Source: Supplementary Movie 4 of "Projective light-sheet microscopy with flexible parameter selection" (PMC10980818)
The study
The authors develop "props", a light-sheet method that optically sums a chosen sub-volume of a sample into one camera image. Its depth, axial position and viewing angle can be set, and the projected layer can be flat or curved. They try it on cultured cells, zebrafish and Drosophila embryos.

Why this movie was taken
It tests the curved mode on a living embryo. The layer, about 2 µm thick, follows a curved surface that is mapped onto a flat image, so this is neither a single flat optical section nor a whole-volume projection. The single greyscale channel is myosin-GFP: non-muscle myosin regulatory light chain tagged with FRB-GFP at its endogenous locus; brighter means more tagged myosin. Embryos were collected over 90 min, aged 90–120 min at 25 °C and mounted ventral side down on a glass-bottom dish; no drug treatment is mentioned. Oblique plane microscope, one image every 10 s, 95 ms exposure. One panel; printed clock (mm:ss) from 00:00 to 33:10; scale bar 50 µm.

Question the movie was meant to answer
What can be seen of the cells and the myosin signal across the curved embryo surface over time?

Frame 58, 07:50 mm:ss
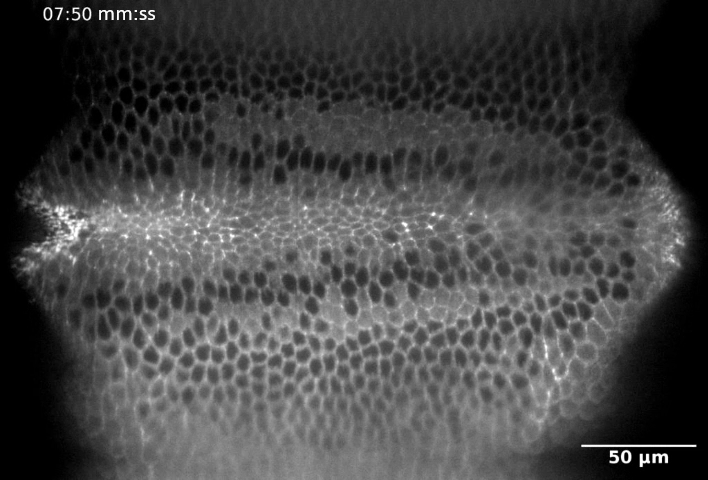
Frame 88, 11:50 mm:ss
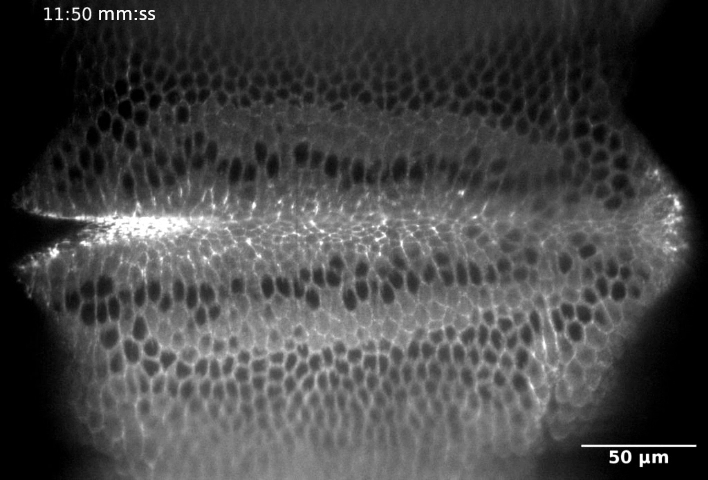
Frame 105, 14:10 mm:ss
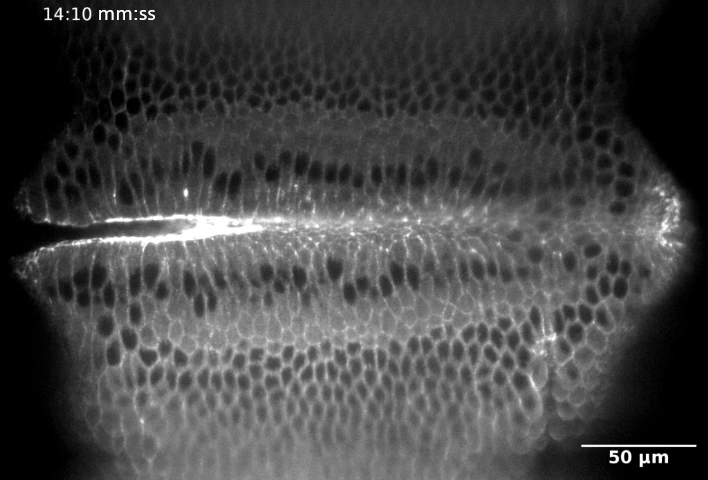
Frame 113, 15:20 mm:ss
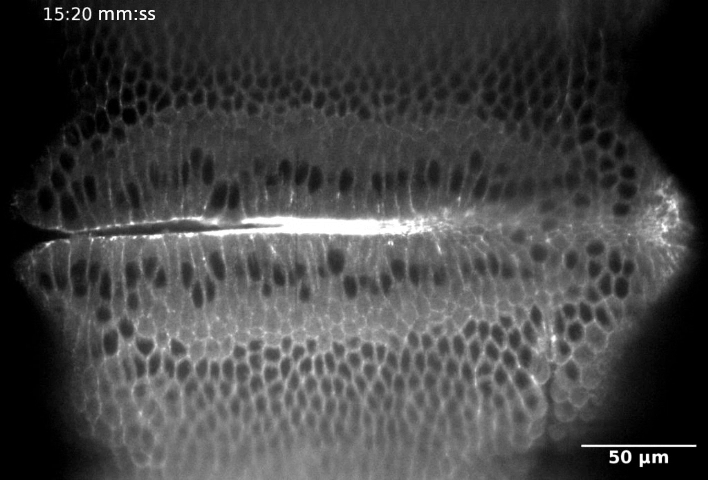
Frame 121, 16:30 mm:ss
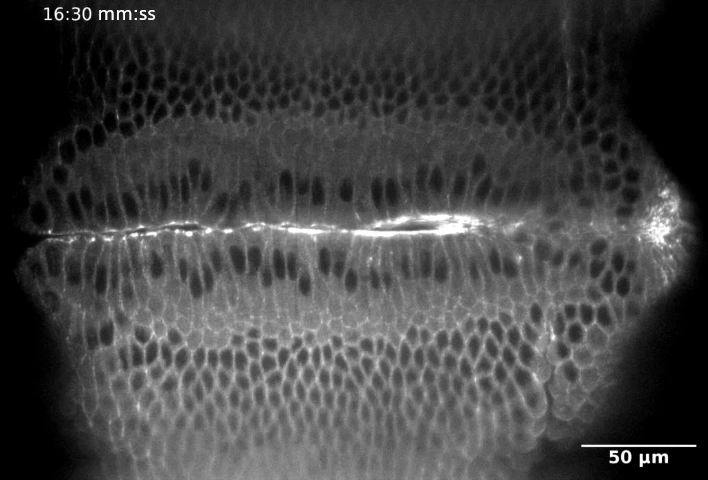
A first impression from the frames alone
An early, isolated myosin hotspot lies where the furrow front later slows and a second groove opens. Seen: by about 05:30-08:30 a small group of midline junctions becomes very bright, ahead of the main posterior-high myosin gradient and separated from it by dimmer constricting cells. It does not fold then. At 15:20 the fast dense seam has just reached about this axial level. After that its front advances much more slowly, and the lens-shaped groove opens in this neighbourhood by 16:30. Inference: the fast run may not be simple spreading from folded tissue. It may connect the posterior domain to a second pre-contracted centre, with the slowing marking the limit of primed tissue. Other explanations are coincidence, or local geometry that makes the layer lose the apices there first. Earlier notes gave the slowing but did not link it to this hotspot.

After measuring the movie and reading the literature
Early myosin spot shows no clear folding role
In one fly embryo a few belly cells light up early with the contractile protein myosin just behind the place where an advancing fold later slows, but similar spots lie equally in fast and slow stretches, so nothing here shows that such spots steer the fold.

When the fly mesoderm folds inward, its cells first load their outer surfaces with myosin. The first reader saw one early bright cluster ahead of the fold and proposed that it is a second, pre-contracted centre that shapes where the fold runs fast, slows and opens a groove.

What cannot be tested comes first. There is one embryo with myosin, no depth measurement, no ablation, and cell tracking failed during folding. Cause is therefore untested.

The cluster is real. Spots at x about 405 and 430 brighten from 5.5 min to a peak near 8-9 min and keep their axial level. They are the three strongest of the 20 leading foci. But spots at x about 195, 230 and 304 are nearly as bright and early, and the dimmer gap is partly filled by 10-12 min.

The rhythm of the front is real: 8-11 µm/min at x=170-230, 35-62 in the middle, 14-20 anteriorly, with slowing 9-20 µm beyond the main spot. The groove is not evidently a second one. Open slit segments follow the front from 14 to 19 min and pass the hotspot level at 16.3-16.7 min.

The proposed link finds no support. Ten of 20 foci lie in fast stretches, against 11 of 21 midline bins; rank correlations with speed are 0.006-0.21, and seven foci sit in the slowest stretch. The hotspot level folds no earlier than the smooth trend. Against my reading, the three brightest foci are all in the fast stretch, and the test would find a moderate effect only 5-33% of the time. A moderate effect is not excluded.

A second embryo with a membrane label repeats the rhythm: about 20-22, 72-90 and 26-28 µm/min. Myosin is unseen there.

A plainer account is geometric: the seam is where the sinking apical surface crosses a layer that is straight along the embryo. This is inference, about 55%. It does not by itself explain the late anterior arm. The anterior edge of visible myosin, near x=435-460, may be the main reason for the last slowing, though layer depth confounds it.

The ingredients are known. Furrows propagate without a myosin wave (PMC9187723), early constrictions begin as separate clusters (PMC8284804), and myosin varies by about 45% between cells (PMC10602173). The source paper's passages and figures that I opened show imaging geometry only.

What is left is an axial coincidence in one embryo. Three-dimensional myosin stacks of several embryos, with foci ablated, would decide.

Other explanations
1. Pre-contracted second centre carries the front forward (first reader). For: 3 of 3 brightest foci in the fast stretch, axial match. Against: no early or two-way folding there; 7 of 20 foci in the slowest stretch; rho near zero, though low power. About 10%.

2. Slowing marks the anterior end of the contractile domain, with no special role for the hotspot. For: very bright pixels are 0-27 per thousand beyond x=460, dark nuclei persist anteriorly to 10-13 min, front slows from about x=450; in Movie 10 larger, less constricted cells lie ahead of the front (by eye). Against: the slowest stretch (x=170-230) lies in bright myosin; layer depth confounds visible apical myosin. About 30% as main cause; compatible with the geometry.

3. Hotspot brightness arises because a few apices enter the layer first. For: nuclei leave the midline as the mesh appears. Against: neighbours in the same plane show mesh but are dimmer. About 15%, separate question; untested without depth.

4. Saturation or duplicated frames. 0.03-0.07% of pixels at 250 or more when the hotspot forms, 0.7% in the seam; duplicates removed. Rejected for the hotspot's existence; seam intensity is not quantitative.

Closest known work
Nearest: PMC9187723 (passages read). Same: furrow propagates along AP and the midline flattens, with MyoII and constriction uniform along AP and no myosin wave. Differs: true 3D depth, from mid-region to both poles; here a posterior-first crossing of a fixed layer.
PMC8284804 (passages read). Same kind: early constricted cells begin as disconnected singlets, doublets and small clusters, later joined in AP chains. Differs: membrane marker; no link to front speed in the passages read.
PMC10602173 (preprint, passages read): myosin varies about 45% between cells around a smooth envelope that is flat along AP for about 30 cells.
PMC7054018 (review, passages read): AP tension and supracellular network; foci controlling front speed not mentioned in passages read.
PMC8896829 (not opened, abstract only): priming, then myosin-independent folding.
Left as new: only the axial match of the strongest foci with the fast-to-slow change, in 1 embryo, of unproven meaning.

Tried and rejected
Optical-flow tracking through folding: failed; one control point jumped 66 px in y within 70 s. Low front thresholds picked up early foci; thresholds 190-210 averaged instead. First kymograph (y 235-290) missed the seam near y 226; recentred on 205-260. Apical area not segmented: the layer cuts nuclei in some cells and apices in others. My earlier reading that the speed test refuted a link was too strong: injected effects show low power, so it is now 'no support'. Arrival time against position (rho 0.999) shows that the arrival measure itself works.

